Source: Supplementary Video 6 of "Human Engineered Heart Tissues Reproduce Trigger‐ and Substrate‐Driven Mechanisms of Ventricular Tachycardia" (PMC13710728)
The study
The authors build millimetre-scale heart tissues (EHTs, about 4 mm long) from human iPSC-derived cardiomyocytes and primary human ventricular fibroblasts (3:1) in collagen, anchored between two pillars. They optically map voltage and calcium to ask whether such tissues can model ventricular arrhythmia mechanisms.

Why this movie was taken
It is the representative recording of the acquired long-QT condition (aLQTS: low K+/Mg2+ Tyrode's solution plus 500 nM E-4031, a hERG blocker), with field pacing at 1.0 or 1.5 Hz (which is not stated for this tissue; nor is the iPSC line). Blebbistatin suppresses contraction. Left panels: normalised fluorescence (0-1, blue low, red high) of voltage (RH-237, top) and calcium (Rhod-2, bottom). Right panels: phase (-π to π) calculated from voltage (top) and calcium (bottom). The rounded ends are the tissue heads, joined by the shaft. Frames are labelled "VT" (ventricular tachycardia). Acquired at 1000 frames per s, about 22 µm resolution; movie frames are about 8 ms apart, covering about 15.55-18.99 s of the recording. No scale bar.

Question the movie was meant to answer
How do voltage and calcium signals spread across the tissue from beat to beat in this condition?

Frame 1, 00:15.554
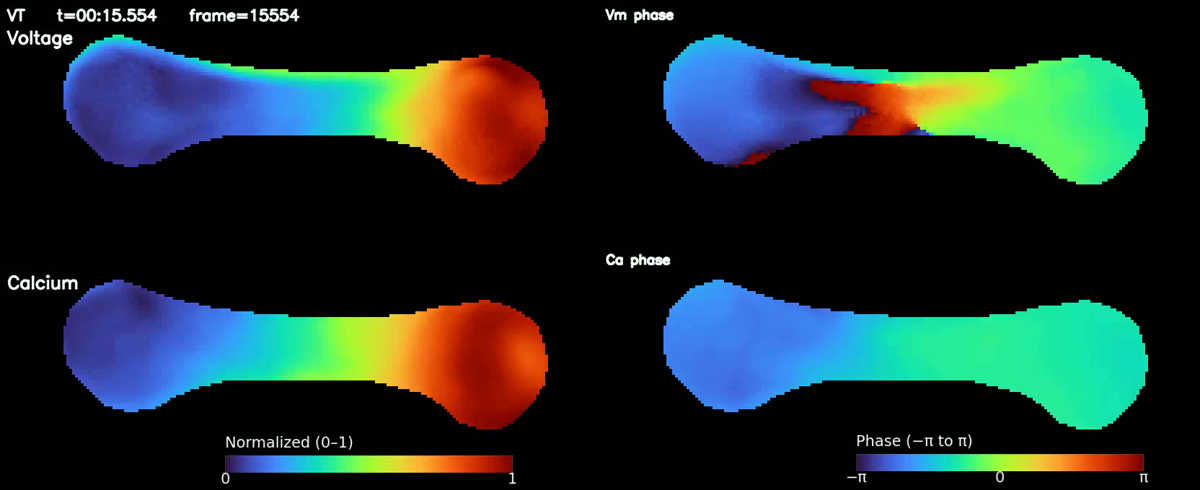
This tissue is a small strip of human heart muscle, with iPSC-derived cardiomyocytes and ventricular fibroblasts in collagen, its two heads joined by a shaft. Normally sodium current fires each myocyte, gap junctions pass the depolarisation on, and L-type calcium entry triggers sarcoplasmic reticulum release; potassium currents then end the action potential. At the roughly 20 cm/s reported for human ventricular engineered tissue (PMC6946709), a wave should cross 4 mm in about 20 ms, well within one action potential, and field pacing that captures should fire most myocytes almost together. Either way, both heads should be depolarised together for most of a beat.

Here E-4031 blocks hERG, and low K+ further weakens repolarising current. Long plateaus let L-type channels recover and reopen, which can produce early afterdepolarisations. The movie asks whether beats still spread in order.

Right now the two heads are out of step. RH-237 reports one head strongly depolarised and the other near its minimum, with a steep gradient along the shaft; Rhod-2 shows calcium following the same pattern. Voltage phase runs through a nearly full cycle in mid-shaft, while calcium phase changes smoothly. The converging phase values there could mark wavebreak or simply poorly defined phase in low-amplitude signal. One frame cannot distinguish an advancing wave from a head that is late to repolarise.

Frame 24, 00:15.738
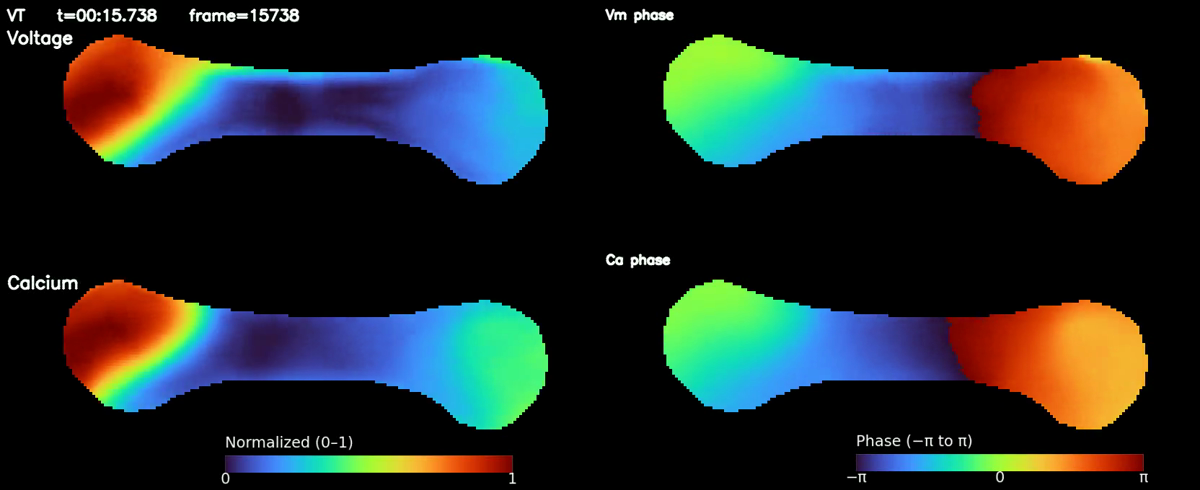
The previous beat is ending in one head while a new one starts in the other. The late head's voltage and calcium fall first beside the shaft and last at its far end, so it was the tail of a wave running toward that end, not a fresh advance. The phase boundary becomes a single line across the tissue and follows that recovery, so the earlier tangle was probably poorly defined phase rather than wavebreak.

From about 15.62 s, myocytes at the opposite head's outer side margin depolarise, and the front sweeps across that head toward the shaft. It covers about 0.65 mm in 95 ms, near 0.7 cm/s if the tissue is 4 mm long, probably because sodium current or coupling is weak. hERG block can itself depolarise resting iPSC-derived myocytes (PMC3396384), which would inactivate sodium channels, but normalised RH-237 cannot show resting potential. This slowness helps explain the out-of-step heads. Calcium tracks voltage, as expected of coupled excitation and release.

The shaft stays near minimum, so no visible wave returned through it. Paced capture, a spontaneous focus or breakthrough from unimaged depth remain possible.

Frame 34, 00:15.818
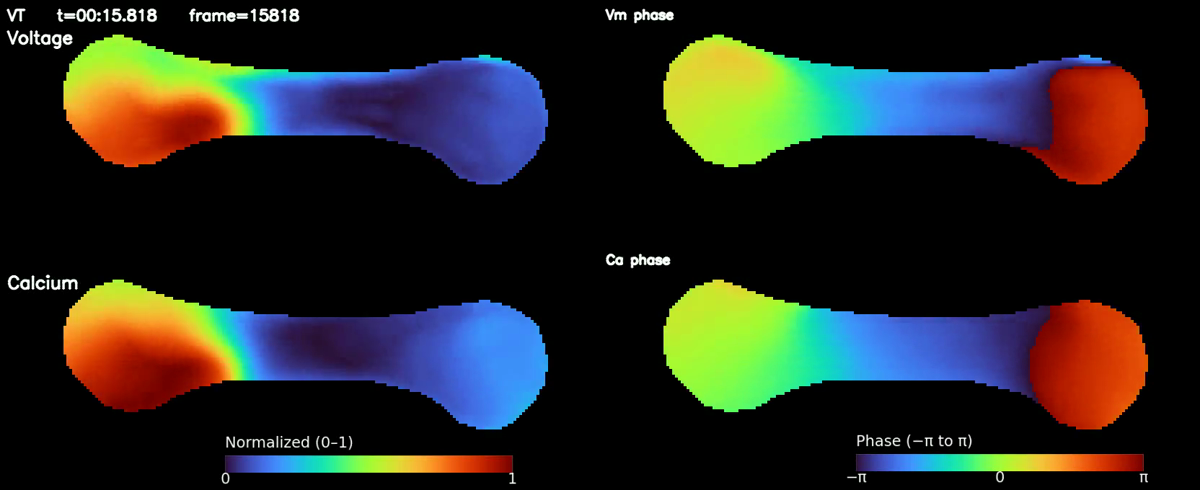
The new beat has filled its first head and is entering the shaft, but only along one side. On the side where it began, the front stops at the shoulder, about 1.1 mm along the tissue, by 15.738 s and makes no progress for the next 80 ms. Along the opposite side it advances about 1 mm in the same time, near 1.2 cm/s, and carries the wave into the recovered shaft. Myocytes at the stalled shoulder reach only about half of maximum voltage, so current there is probably too weak to excite the cells beyond it, through local coupling, alignment or geometry. The wave has to pivot around this corner.

Myocytes at the side margin that fired first are already repolarising, about 180 ms after onset. RH-237 falls there before Rhod-2, as expected if calcium removal by SERCA and Na⁺/Ca²⁺ exchange lags voltage. So short a peak is not the long plateau expected of hERG block; a fast rate may have shortened it, or this may be only partial repolarisation.

At about 1 cm/s, the depolarised stretch is probably about 2 mm, shorter than the tissue. The opposite head keeps recovering, voltage ahead of calcium, with no sustained new activation.

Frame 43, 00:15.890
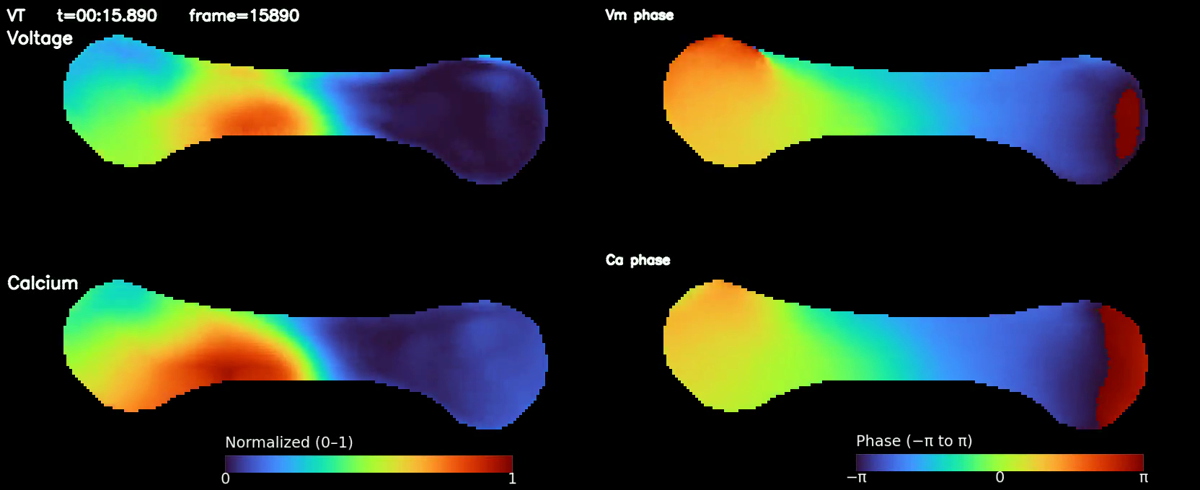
The beat is now a travelling pulse with both a front and a tail, because recovery follows it out of the first head. RH-237 shows the front advancing about 0.6 mm into the shaft in 72 ms, about 0.8 cm/s, led by the side opposite the origin. The shoulder on the origin side still lingers near half of maximum and joins late, so the narrowing has not blocked the beat but delays it on that side. Behind it, the side margin that fired first has fallen to about a quarter of maximum, while the rest of that head sits at about 0.35-0.5. That makes the earlier partial-repolarisation explanation less likely: these action potentials really are brief, perhaps because of a fast rate. No myocyte region visibly re-depolarises during its decline, so there is no early afterdepolarisation here.

Rhod-2 stays high longer behind the voltage peak, consistent with slower calcium removal. The far head reaches its voltage minimum while calcium is still settling, probably leaving it more excitable for the arriving wave. Voltage-phase contours converge at the first head's shoulder, but without renewed activation this is not evidence of reentry.

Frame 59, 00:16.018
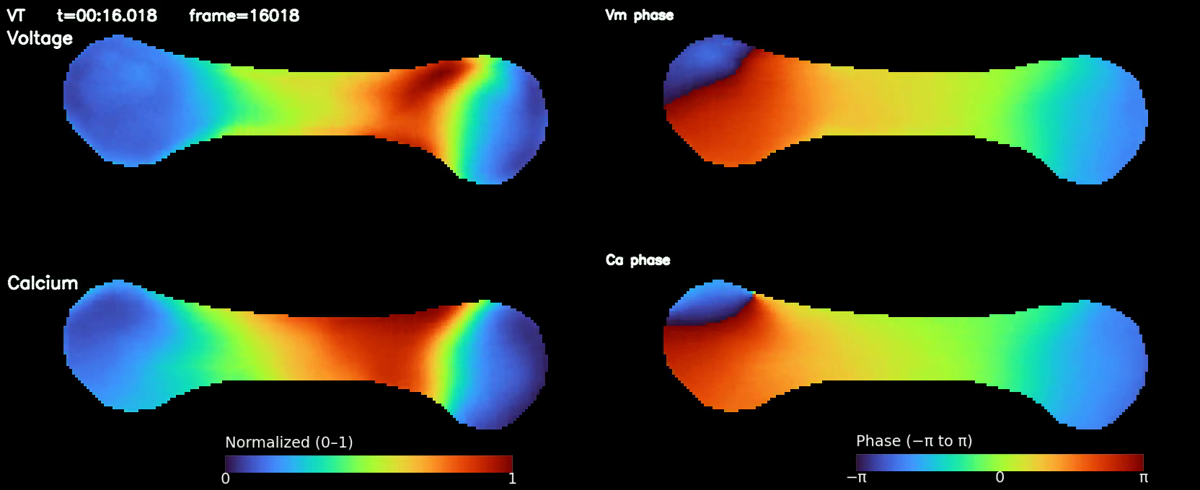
The beat is crossing from the shaft into the far head without block, and recovery follows it down the tissue. RH-237 shows the front moving about 1.2 mm in 128 ms, still near 1 cm/s, perhaps slightly slower where the tissue widens. There, fewer active myocytes must charge more resting ones, so a small source-sink mismatch is plausible. The front squares off in the shaft, then leads along one side margin of the far head, suggesting local differences in coupling, alignment or recovery.

Voltage rises faintly ahead of the steep front while calcium there stays low, consistent with electrotonic charging before calcium release, although optical blur could contribute.

Behind it, the first head is near its minimum and mid-shaft voltage falls ahead of calcium. The depolarised stretch spans about 1.8 mm, supporting the earlier estimate of about 2 mm. The first head can therefore recover while the other is still activating. Phase wraps at the original firing margin, but without a clear upstroke this is not yet a new beat.

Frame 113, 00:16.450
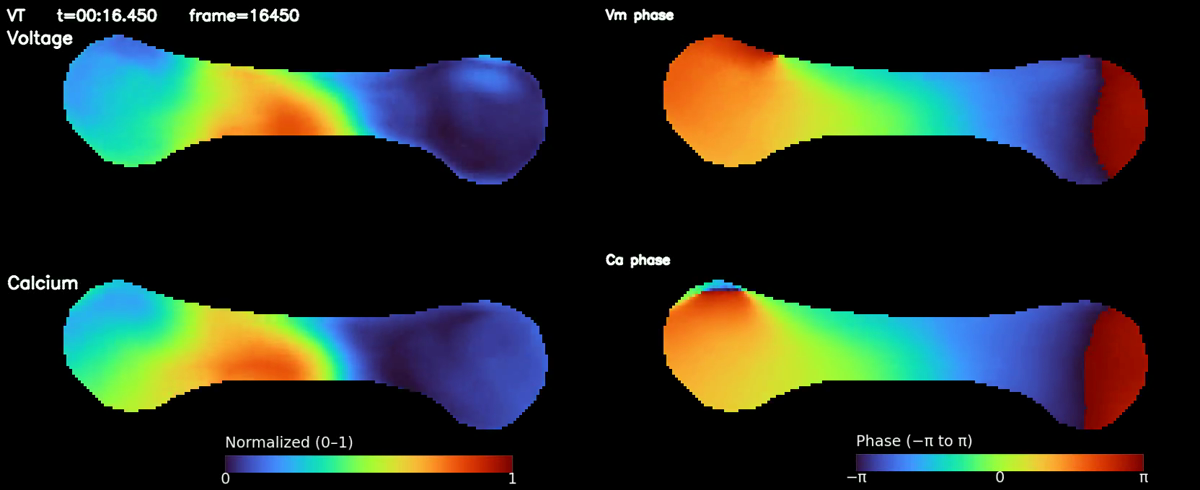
The tissue finishes one beat and starts another from the same place. The far head fills and reaches peak voltage at its outer end by about 16.16 s, while myocytes at the first head's outer side margin fire again. This overlap reproduces the opening frame's out-of-step heads.

The two beats start about 520 ms apart, near 1.9 Hz, so simple one-to-one capture at 1.0 or 1.5 Hz now looks unlikely. The margin had returned close to its voltage minimum first, which argues against an early afterdepolarisation. No wave travels back through the recovering shaft to reach it. A repeating focus, through automaticity or delayed afterdepolarisations, is the simplest guess, though a small or deep reentrant circuit could look the same.

The new wave again crosses the head and enters the shaft with calcium following, now at about 0.8 cm/s and leading along the side opposite the origin. The far head has recovered to low voltage and calcium, so it is probably excitable again.

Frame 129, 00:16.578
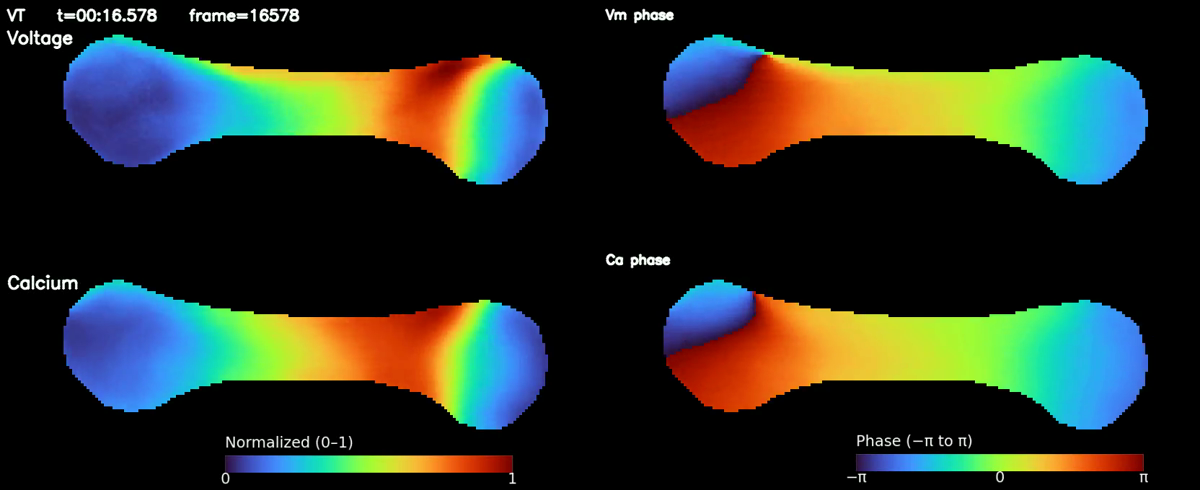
The second beat crosses the shaft and enters the far head without block, closely repeating the first. RH-237 shows the front advancing about 1 mm in 128 ms (0.8-0.9 cm/s), slowing somewhat as the tissue widens, which strengthens the source-sink idea. The oblique front squares off in the shaft, then leads along the origin-side margin of the far head. Shaft myocytes recover obliquely too: the side that fired first repolarises first, so recovery probably follows activation order.

The origin-side shoulder again fires late, near 16.50 s, well after the opposite side of the shaft mouth, so the pivot around this corner recurs from beat to beat. A weak tail of that activity reaches back toward the origin margin but fades to about 0.2 of maximum, too little to call a conducted wave.

The first head's origin margin may be preparing a third beat. Rhod-2 and RH-237 both flicker upward at its extreme rim between 16.554 and 16.578 s, but myocytes just inside the rim stay near minimum. The rim is too unsteady to say whether calcium or voltage moves first.

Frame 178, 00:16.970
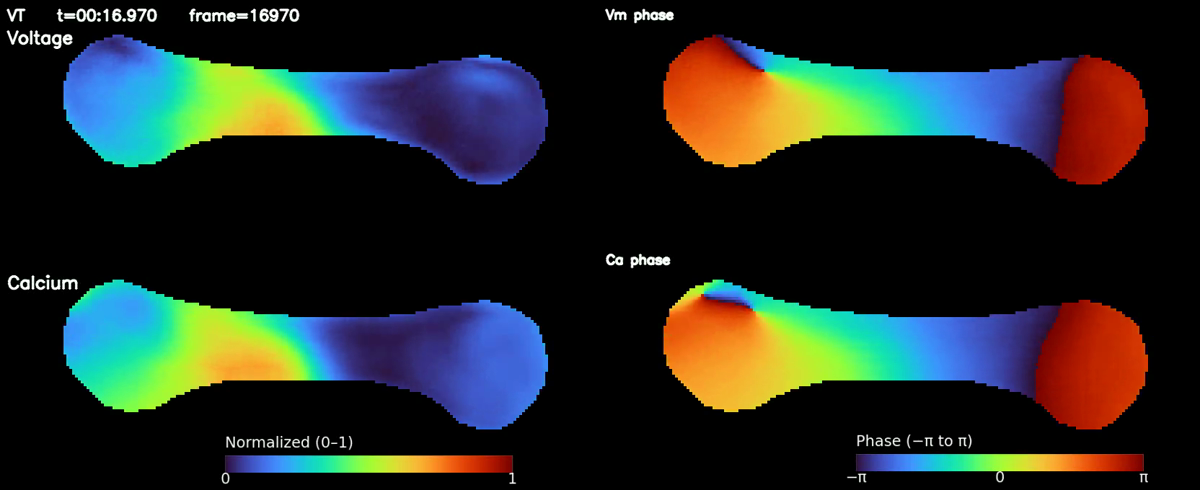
A third beat arises from the same margin of the first head, reaching half of its rise at about 16.67 s. That is about 490 ms after the second beat, against 530 ms for the cycle before, so the rhythm is speeding up. Just inside the rim Rhod-2 and RH-237 rise within a few milliseconds of each other, so calcium does not clearly lead and spontaneous release has no special support.

Meanwhile, the second beat ends in the far head, and recovery follows it outward. The new wave crosses the first head, turns at its lateral shoulder and enters the shaft along the side opposite the origin. It enters the shaft at roughly 0.6-0.7 cm/s, slower than the first two beats. Peak voltage in that head has slipped from near maximum to about 0.86 and its upstroke is about a quarter slower, as expected if sodium channels have less time to recover at a shorter cycle.

My earlier dismissal of reentry at the shoulder was too firm: voltage-phase contours converge there again and persist as the wave pivots. A 490 ms circuit at 0.6-0.8 cm/s needs only 3-4 mm, which could probably fit around this head. The return limb from shoulder to origin is not clearly seen, so a focus remains possible.

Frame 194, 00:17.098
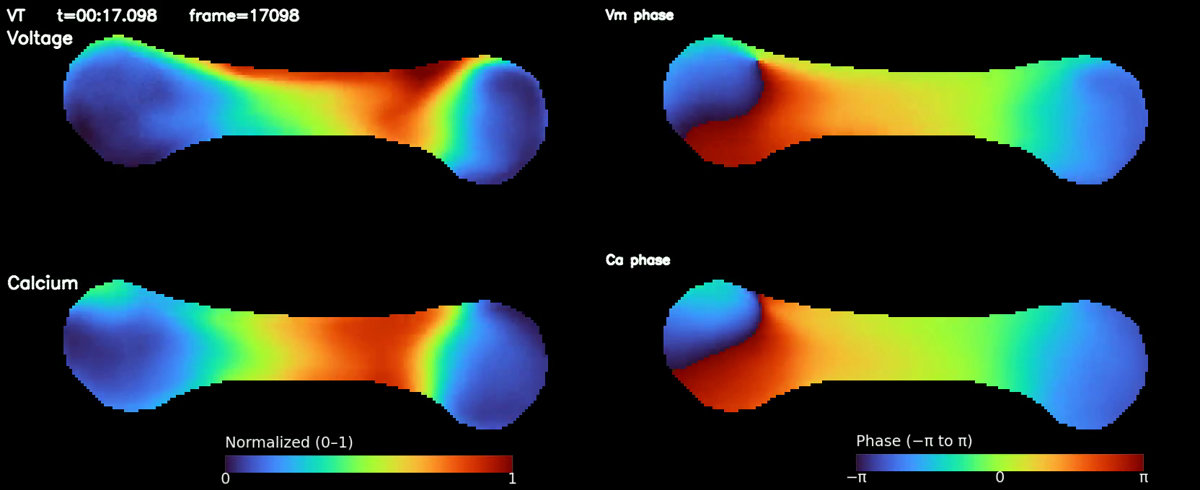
The third beat conducts without block through the shaft and into the far head while the first head prepares another. RH-237 shows the front moving about 1.1 mm in 128 ms, near 0.9 cm/s. Conduction has therefore sped up since leaving the shoulder, so part of the earlier slowing probably reflected the turn. The front squares off in the shaft, then leads along the origin-side margin of the far head, whose myocytes had reached low voltage and calcium just before it arrived.

Recovery stays oblique: shaft myocytes opposite the origin fired and recover first.

The late-firing shoulder now reaches further back into the first head. From about 17.02 s a weakening depolarisation spreads from it along the margin toward the origin, still about 0.3 of maximum midway and under 0.2 near the origin at 17.04-17.07 s; Rhod-2 shows the same weak hump. A reentrant return limb would look like this, although electrotonic spread from the active shoulder is equally possible. The origin margin then starts to rise. The point where phase contours converge stays at the shoulder in both signals. The extreme rim flickers too much to order calcium and voltage, so focus versus reentry remains unresolved.

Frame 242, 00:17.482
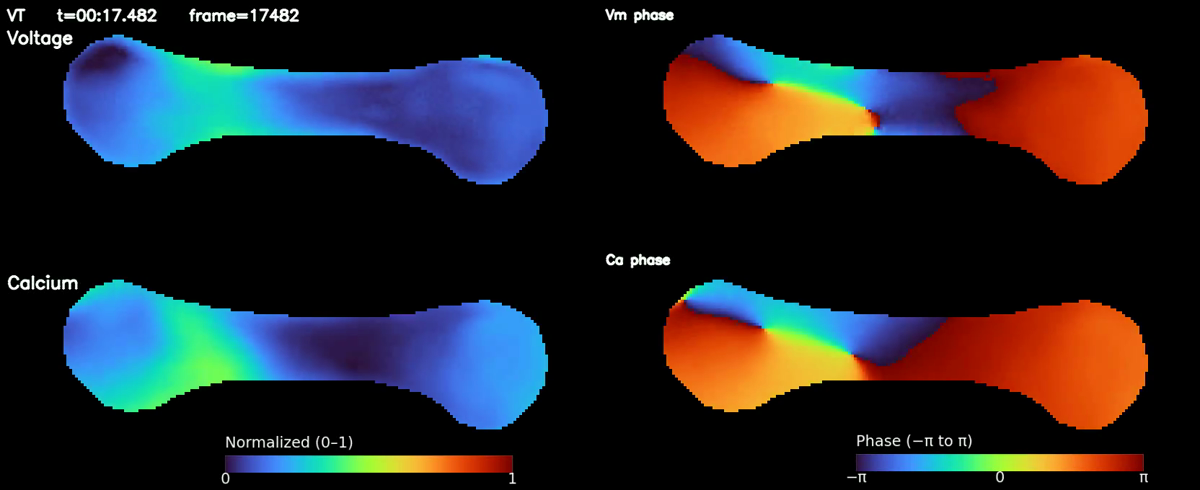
The fourth beat crosses the first head but falters at the shaft mouth, while the third dies away in the far head. It fires about 475 ms after the third, the shortest cycle so far, and the head responds less: peak voltage at its centre is about 0.82 and the upstroke about 40% slower than in the first beat. From the origin margin, activation sweeps to the opposite side by 17.354 s, where RH-237 is still near three-quarters of maximum. It then stalls, advancing little over the next 128 ms as voltage falls below 0.4. Shaft myocytes ahead have been near minimum since about 17.29 s, so a weak, rate-depressed source feeding many resting cells seems likelier than simple refractoriness. Delayed conduction is still possible.

The weakened wave instead spreads across the shaft mouth: the origin-side shoulder rises from about 0.25 to nearly 0.4 in the last 64 ms. Phase contours have rotated about a point near that shoulder throughout this beat. This begins to show the missing return limb and shifts my judgement toward reentry, although activation has not yet reached the origin margin, where voltage is minimal. The new second convergence in the shaft lies in low-amplitude signal, so it could mark local wavebreak or poorly defined phase.

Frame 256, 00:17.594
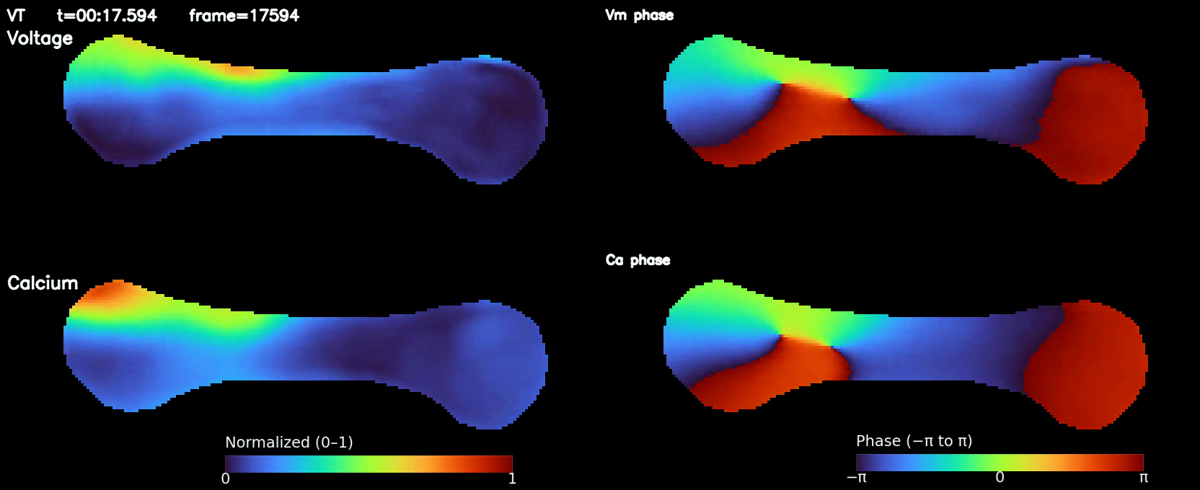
The stalled fourth beat has turned back on itself and is re-exciting the head it came from, so the missing return limb of a reentrant circuit is now visible. Activation crosses the shaft mouth, RH-237 at the origin-side shoulder climbs past 0.6, highest at the edge, by about 17.54 s, and depolarisation then runs along that margin to the origin, from near minimum to about half by about 17.58 s. The wave next spreads across the head's recovered myocytes. Covering about 1 mm in under 100 ms gives 1-2 cm/s. The origin is re-excited about 420 ms after the fourth beat began, so this cycle is shorter still than the 475 ms before it.

Rhod-2 was still slightly raised at the origin margin while voltage there was minimal, but it was falling, so this is probably calcium not yet cleared from the fourth beat rather than new release.

The second convergence persists in both voltage and calcium at the shaft mouth, rotating opposite to the first, so it is probably real wavebreak rather than poorly defined phase. A weak front also edges into the shaft along the origin side, as a figure-of-eight pattern would produce. The far head, still unactivated, sits near minimum and is probably excitable.

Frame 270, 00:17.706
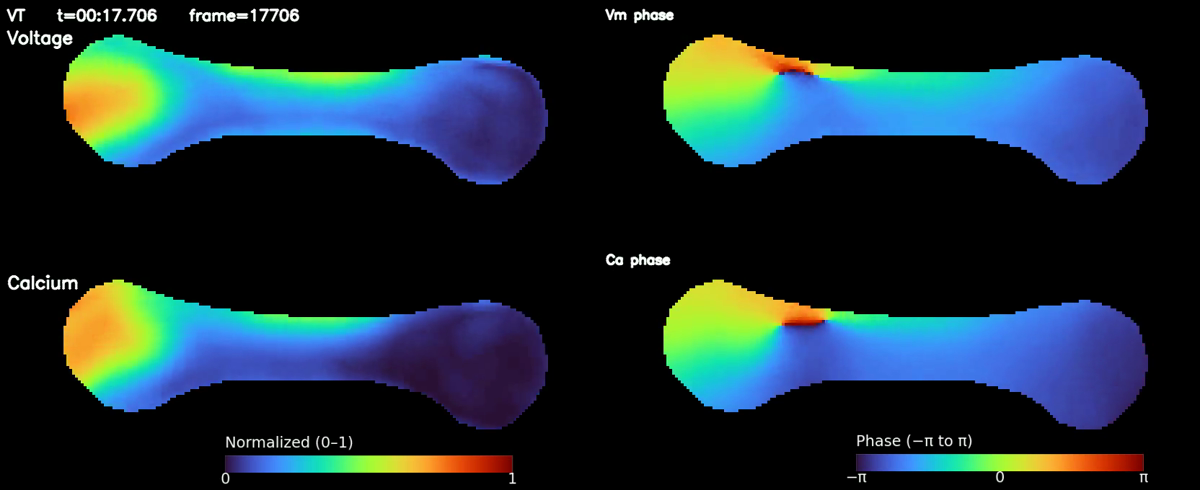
The wave that turned back is now running as two branches. In the first head it sweeps from the origin margin toward the opposite side, advancing about 0.6 mm in 112 ms, slower than when it ran along the margin. Voltage at the head's centre climbs more slowly than in any earlier beat and reaches only about 0.73, as expected of myocytes re-excited before full recovery. The origin myocytes are already repolarising while their Rhod-2 peaks slightly later, so calcium does not lead voltage.

The second branch creeps about 0.8 mm along the shaft's origin-side edge. RH-237 reaches only about 0.5-0.6 there and 0.2-0.25 across most of the shaft, with calcium equally confined. A thin strip of active myocytes probably loses current to resting neighbours, so this branch could still fail. The far head stays near minimum; its phase merely wraps as the trough passes.

As the shoulder recovers between the branches, the two convergence points close in on each other at that edge, in voltage and calcium alike. They may annihilate, which would end the figure-of-eight; if the head wave returns to the shoulder again, reentry would be sustained.

